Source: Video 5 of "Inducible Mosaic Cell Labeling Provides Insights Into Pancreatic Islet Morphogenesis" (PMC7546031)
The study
The authors build transgenic tools that label scattered single endocrine cells in the pancreas of living zebrafish larvae, to study cell shape and movement while islets form.

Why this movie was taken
It is one of a set comparing isolated cells with cells in clusters of four or more; this one is labelled "clustered". Larvae carry pax6b:GFP, nd:Gal4ER and UAS:LifeActTdT. A Notch inhibitor at 4 days post fertilization triggers early formation of secondary islet cells; tamoxifen then switches on LifeActTdT in a few of them. The opening two-colour image gives context: green (GFP) marks all endocrine cells, red (LifeActTdT) marks actin in the labelled cell, and orange or yellow is overlap. The time-lapse then shows the red channel alone, in grey, with brighter meaning more LifeActTdT signal. Frames are projections of confocal stacks, taken live in anaesthetised larvae about every 2 min; the printed clock ends at 28 min. No scale bar is visible in the frames supplied.

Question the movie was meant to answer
How do the shape and outline of a single islet cell within a cluster behave over time?

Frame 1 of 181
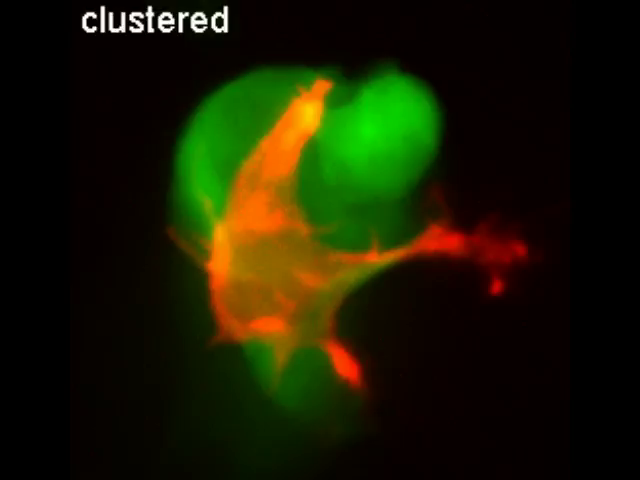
This is a small secondary islet forming in a living zebrafish larva, where newly differentiated endocrine cells gather into a hormone-secreting cluster. Blocking Notch releases progenitors from being held undifferentiated, so such cells appear early. pax6b:GFP reports endocrine identity in all of them, while LifeActTdT, which binds filamentous actin, is switched on in only a few, so one cell's outline can be followed among unlabelled neighbours. In motile cells generally, actin assembly pushes out protrusions and myosin-driven contraction pulls them back; the movie asks how much of that remodelling continues once a cell has joined a cluster.

The labelled cell is far from a compact, rounded epithelial shape. Its body lies against rounded GFP-positive neighbours, and a broad, actin-rich arm tapers up between two of them, probably following their contact surfaces. A long process skirts one neighbour and runs beyond the GFP-positive cells, ending in an irregular, lobed tip; a shorter, thick one projects from the opposite end of the body, and fine spikes line the edges. LifeActTdT is strong in the arms and patches of the margin but weaker over the body, as expected for a cortical, protrusive actin network. The GFP-poor outer process may be exploring surrounding tissue or anchoring there; one still image cannot distinguish these, or show which protrusions are active.

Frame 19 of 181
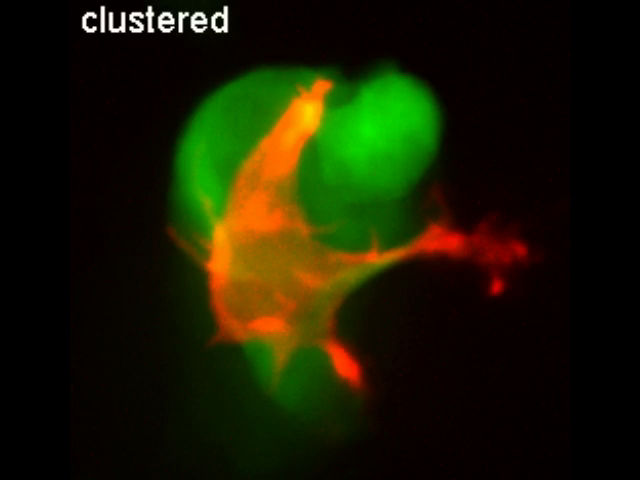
The cell shows no change here: its arms, finest spikes and lobed outer tip, as well as its GFP-positive neighbours, all keep the same form. This should not be read as a quiet cell. No clock is running, and the two-colour opening view is probably one time point held on screen, so it says nothing yet about whether actin is turning over or the protrusions are stable.

The held view does refine one point about the long process. A GFP-positive strand leaves the body along the outer side of the process's flared base, beside the LifeActTdT-rich shaft rather than on it. The two merge farther out, and GFP then fades towards the tip, where LifeActTdT remains clear. This could be the cell's own cytoplasm filling the base and giving way to a thin, actin-rich end with little volume to hold GFP, so the GFP-poor tip is probably still part of this endocrine cell. An unlabelled neighbour's process running alongside could give the same picture. Whether the tip is probing or anchored has to wait for the time-lapse.

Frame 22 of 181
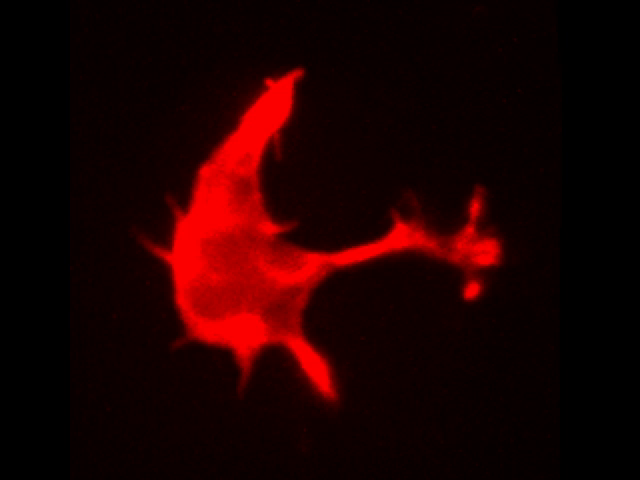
The cell rebuilds its finest protrusions while keeping its main architecture. Now seen in LifeActTdT alone, it keeps the arm, long process, shorter process and several marginal spikes, but the outer tip carries a distinct upright branch where there was only a ragged lobe, and a spike near the base of the long process is gone. The shorter process also reaches a little farther.

Actin assembly and disassembly at the tips probably drive these changes, while the arms hold against neighbouring cells or matrix. The concave inner edge still follows the contour of the now-hidden round neighbour, supporting the idea that contact shapes the cell. The tip looks more like a probing structure than a fixed anchor, though it could do both.

The interval and even the order of the two views are unknown without a clock, so no rate follows. The stronger, partly saturated display also rules out reading the brighter signal as added actin.

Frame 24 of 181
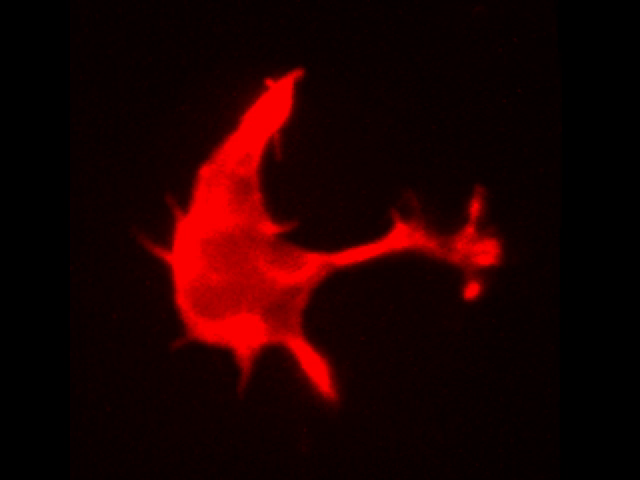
The cell shows no change here: its arms, fine marginal spikes and branched outer tip all keep the same form and the same LifeActTdT pattern. This is most likely one time point still held on screen, since no clock is running, so the stillness says nothing about how stable its protrusions or actin are.

The held view does show that the cell distributes its actin unevenly. LifeActTdT is strong in the broad arm, the shorter process and the margin away from the concave side, though the display saturates in much of these regions and cannot rank them. It is weaker over the middle of the body, where the nucleus and organelles probably fill much of the volume. At the base of the long process, a bright curved band borders a dimmer patch, perhaps cortical actin bracing the process where it leaves the body, or a fold seen in projection. The small bright spot beside the outer tip looks detached, but a neck too thin or dim to see may join it to the cell.

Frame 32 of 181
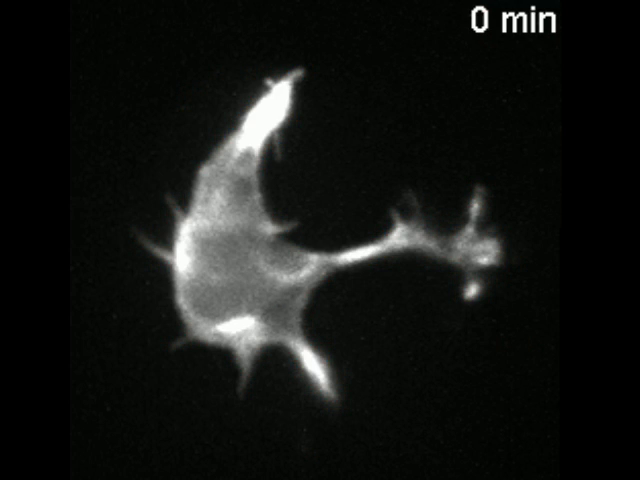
The cell has not changed shape: every spike, arm and outer-tip branch matches the previous view, and the clock now reads 0 min, so this is the same moment and the true start of the time-lapse. It gives a baseline, with nothing yet to say about dynamics.

The less saturated display shows that the cell concentrates its actin in discrete places. LifeActTdT peaks in the outer part of the broad arm, a short bar along the margin above the pointed spike, a patch on the convex side where another spike emerges, and the shafts of the long and shorter processes; the arm's base is only moderate. Such foci probably mark bundled filaments that support protrusions or brace contacts, though membrane stacked in projection could add to them. The long process's tip is dimmer than its shaft, fitting a sparser, perhaps more changeable network.

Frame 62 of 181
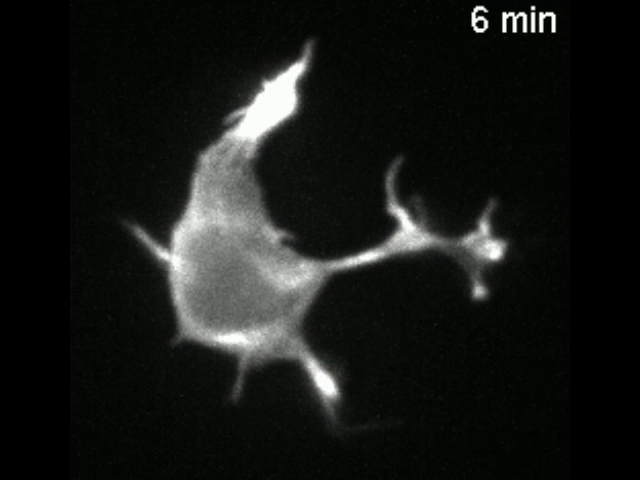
The cell keeps remodelling its edge inside the cluster while its body stays in place: within 6 min it grows some fine protrusions and withdraws others, and its main arms persist. From midway along the long process, a stub that barely changed for 2 min lengthens into a curved filament, probably a filopodium built by actin assembly at its tip and perhaps guided by the round neighbour's surface. The broad arm extends its end spike mostly by 4 min and puts out a short filament from its outer flank. A spike on the convex side lengthens by 2 min, and by 6 min the shorter process sends out a very thin, sharply bent thread, as if deflected by something unlabelled. Meanwhile the cell loses a second convex-side spike by 2 min and one from the arm's concave edge by 4 min.

The convex-side actin patch stays bright to 4 min and weakens only slightly by 6, and the curved band at the long process's base broadens at 2 min but is distinct again by 6. Both could therefore be lasting supports. The seemingly detached spot now shows a faint stalk, supporting a thin neck. Simultaneous growth in several directions suggests local probing rather than directed migration.

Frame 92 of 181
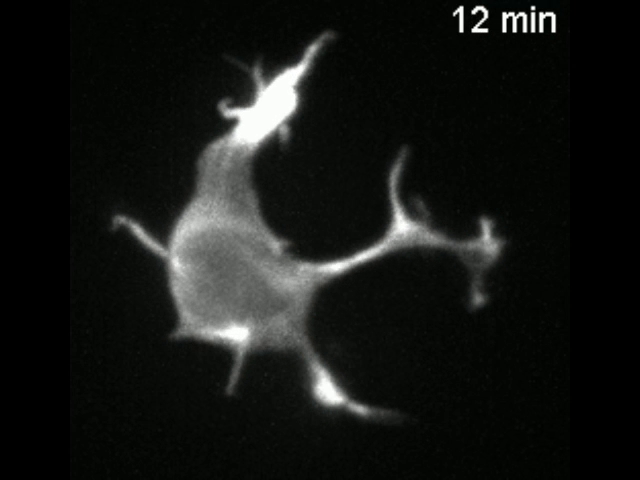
The cell keeps its body in place and concentrates new probing at the end of its broad arm, where LifeActTdT is densest. By 8 min the arm's end spike has lengthened and hooked, and a fine filament has grown from its concave side. By 10 min a forked filament rises from the opposite flank and the filament beside it lengthens, curling by 12 min as the one on the concave side shortens. Tip actin assembly probably drives this growth, with bending from contact or filament mechanics.

Other protrusions change too. The shorter process's faint thread thickens and brightens steadily while its sharp elbow smooths, probably through filament bundling and entry of membrane and cytoplasm; the process's bright swelling dims at 8 to 10 min and is restored by 12. The filopodium on the long process persists, but an outer-tip branch shortens by 12 min. The convex-side actin patch fades between 6 and 10 min although its spike remains, so the spike does not depend on a bright base. By contrast, a focus stays at the base of the pointed spike, consistent with support there.

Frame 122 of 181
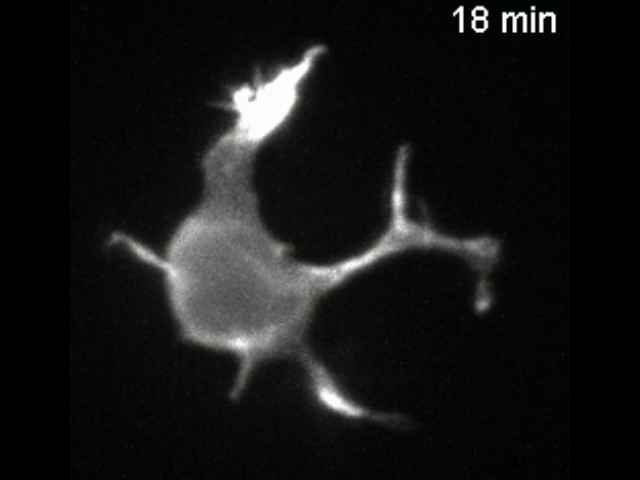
The cell now trims and reshapes its protrusions more than it adds to them, and its shape begins to change as a whole. The arm's neck narrows by about a tenth into a clearer waist, and the angular corner on the convex margin loses its small spike by 16 min and is blunter by 18, while the body becomes only slightly rounder and hardly shifts. Cortical tension is a likely cause, though rotation or pressure from hidden neighbours could do the same.

The arm's actin-rich end stays the most active site: its curled filament condenses into a bright knob while a straight filament projects past it, longest at 16 min and shorter by 18. A brief new filament appears on its concave flank at 14 min and is gone by 16. The outer tip's upright branch is lost by 14 min as LifeActTdT falls there, yet its hanging branch persists.

The midway filopodium straightens, perhaps under tension. The shorter process's bright swelling elongates outward as its thread dims, so my earlier maturation reading no longer holds for the thread. The actin focus at the base of the pointed spike starts to shrink by 18 min while the spike keeps its length, slightly weakening the support idea.

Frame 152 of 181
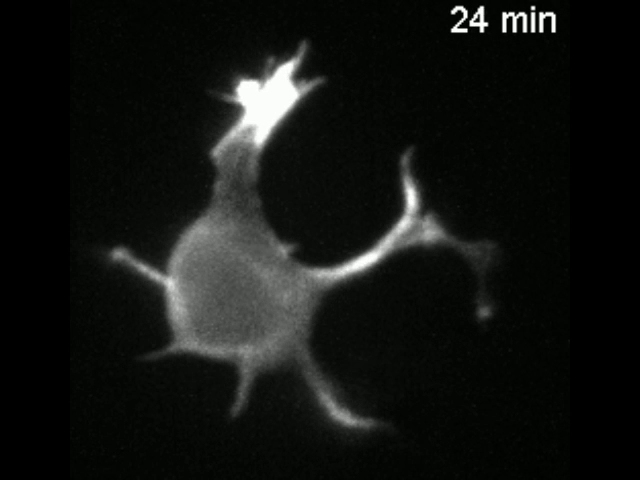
The cell rounds up and redistributes actin among its protrusions. Its body goes from clearly elongated to nearly round by 24 min, as the arm's neck stays narrow and dims and the body's centre moves only slightly away from the arm, probably through cortical tension or cytoplasm drawn into the body.

In the long process, the shaft dims by about a third at 20 min and recovers by 22, suggesting a brief change of focus. By 24 min LifeActTdT forms a continuous bright band that turns up into the midway filopodium. The outer tip loses about half its signal between 18 and 22 min and does not recover, so it probably lost actin or cytoplasm, though it may also have left the imaged depth. The filopodium now bends at its base, so the tension I proposed for its straightening was at most temporary.

The arm's end spike shortens by 20 min as a new filament appears on its inner flank and persists, while the arm's outer shoulder sharpens to a point. The shorter process loses its bright swelling by 24 min but keeps its shaft. The pointed spike persists after its basal focus has faded, arguing against a need for that focus. Meanwhile, the convex margin grows a stub into a tapered spike, mostly between 22 and 24 min.

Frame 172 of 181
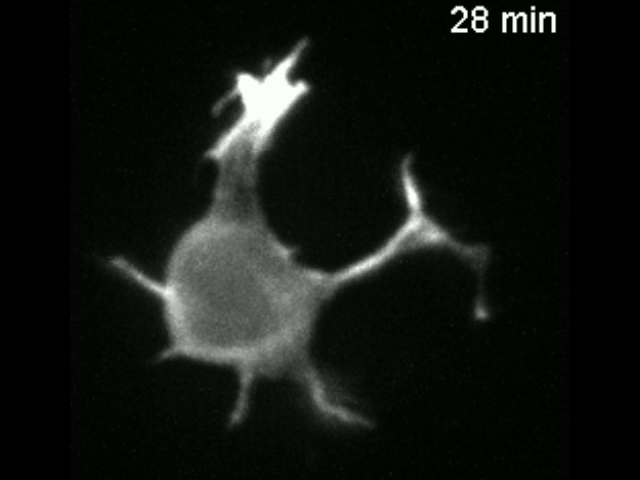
The cell keeps exchanging fine protrusions to the end of the recording while its body stays round and nearly in place. At the broad arm, LifeActTdT builds along the outer shoulder by 26 min and forms a bright strut running to an extended point by 28, probably bundled actin bracing or pushing out that corner; a very faint thread now trails from the point. A curled filament beside the arm at 26 min is followed by a clear filament from the knob at 28, as the inner-flank filament shrinks to a blunt stub. The arm's neck narrows a little further.

The long process's band thins and dims while its shaft straightens, perhaps under tension, but the midway filopodium stays bright. The segment beyond their junction regains signal by 28 min while the outer tip remains dim, which fits local turnover better than a lasting choice of one branch, though a focal shift could contribute.

The convex-side spike that had just grown shortens, while the shorter process bends more sharply. Over 28 min, this clustered cell has combined a nearly stable position and persistent main arms with continual edge remodelling.

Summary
In this forming secondary islet, an endocrine cell reaches between and around its neighbours with long arms. Actin assembly probably extends fine filopodia from them, and disassembly or retraction removes them. LifeActTdT shows the actin of this one cell; pax6b:GFP shows its neighbours only in the opening view.

By 6 min, the cell had grown a curved filopodium midway along its long process, lengthened the broad arm's end spike and sent a thin thread from the shorter process. From 8 to 12 min, the actin-rich arm end became the main site of new filaments. By 14 to 18 min, an outer-tip branch was lost and the arm's neck began to narrow; the body rounded mainly between 18 and 24 min. The convex-side corner grew a spike around 22 to 24 min, and by 28 min a bright strut ran along the arm's outer shoulder. The body shifted only slightly and the main arms persisted, suggesting local probing and cortical reshaping rather than migration.

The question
The clustered cell kept its overall architecture, but its outline was never fixed. About a tenth of its outlined area changed every 2 min. Some fine protrusions appeared, bent or vanished within 2 to 6 min, while the body rounded and the arm's neck narrowed over 10 to 20 min. Compare 6 min (frame 62), 18 min (frame 122) and 28 min (frame 172). The midway filopodium, elongated by 4 to 6 min and kept to the end, shows that some protrusions last.

For this cell the movie answers the question clearly, but for clustered cells in general only partly. It follows one cell for 28 min, without visible neighbours during the time-lapse, and projection hides changes in depth. In other zebrafish islet cells filopodia extend and retract at about 3 µm per minute (PMC5818004), so 2 min gaps can hide whole cycles. The study's supplementary table reports more stable filopodia in clustered than isolated cells (mean 3.57 against 0.27, p = 0.016) and no difference in dynamic events, which fits the lasting filopodium and continual turnover seen here.

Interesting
First, the body rounds as the arm's neck narrows by about a third from its 6 min width. Cortical tension may be driving cytoplasm into the body, or the cell may be preparing to retract the arm or divide. The shape change is clear; its cause is uncertain. Longer imaging with myosin and nuclear reporters, plus myosin inhibition, would test this.

Second, LifeActTdT stays concentrated at the arm's end, beyond a dim neck. In the opening view this end lies between two GFP-positive neighbours, so it could be a specialised contact or polarised domain. The localisation is well supported, the function a guess. Imaging cadherin, polarity proteins and labelled neighbours or vessels would help.

Third, the outer tip's hanging branch keeps a terminal bead on a thinning stalk while the upright branch disappears. It may be attached to an unlabelled target, or be membrane about to be shed. Confidence is low; a membrane reporter with vessel or nerve labels, and laser cutting of the stalk, could separate these.

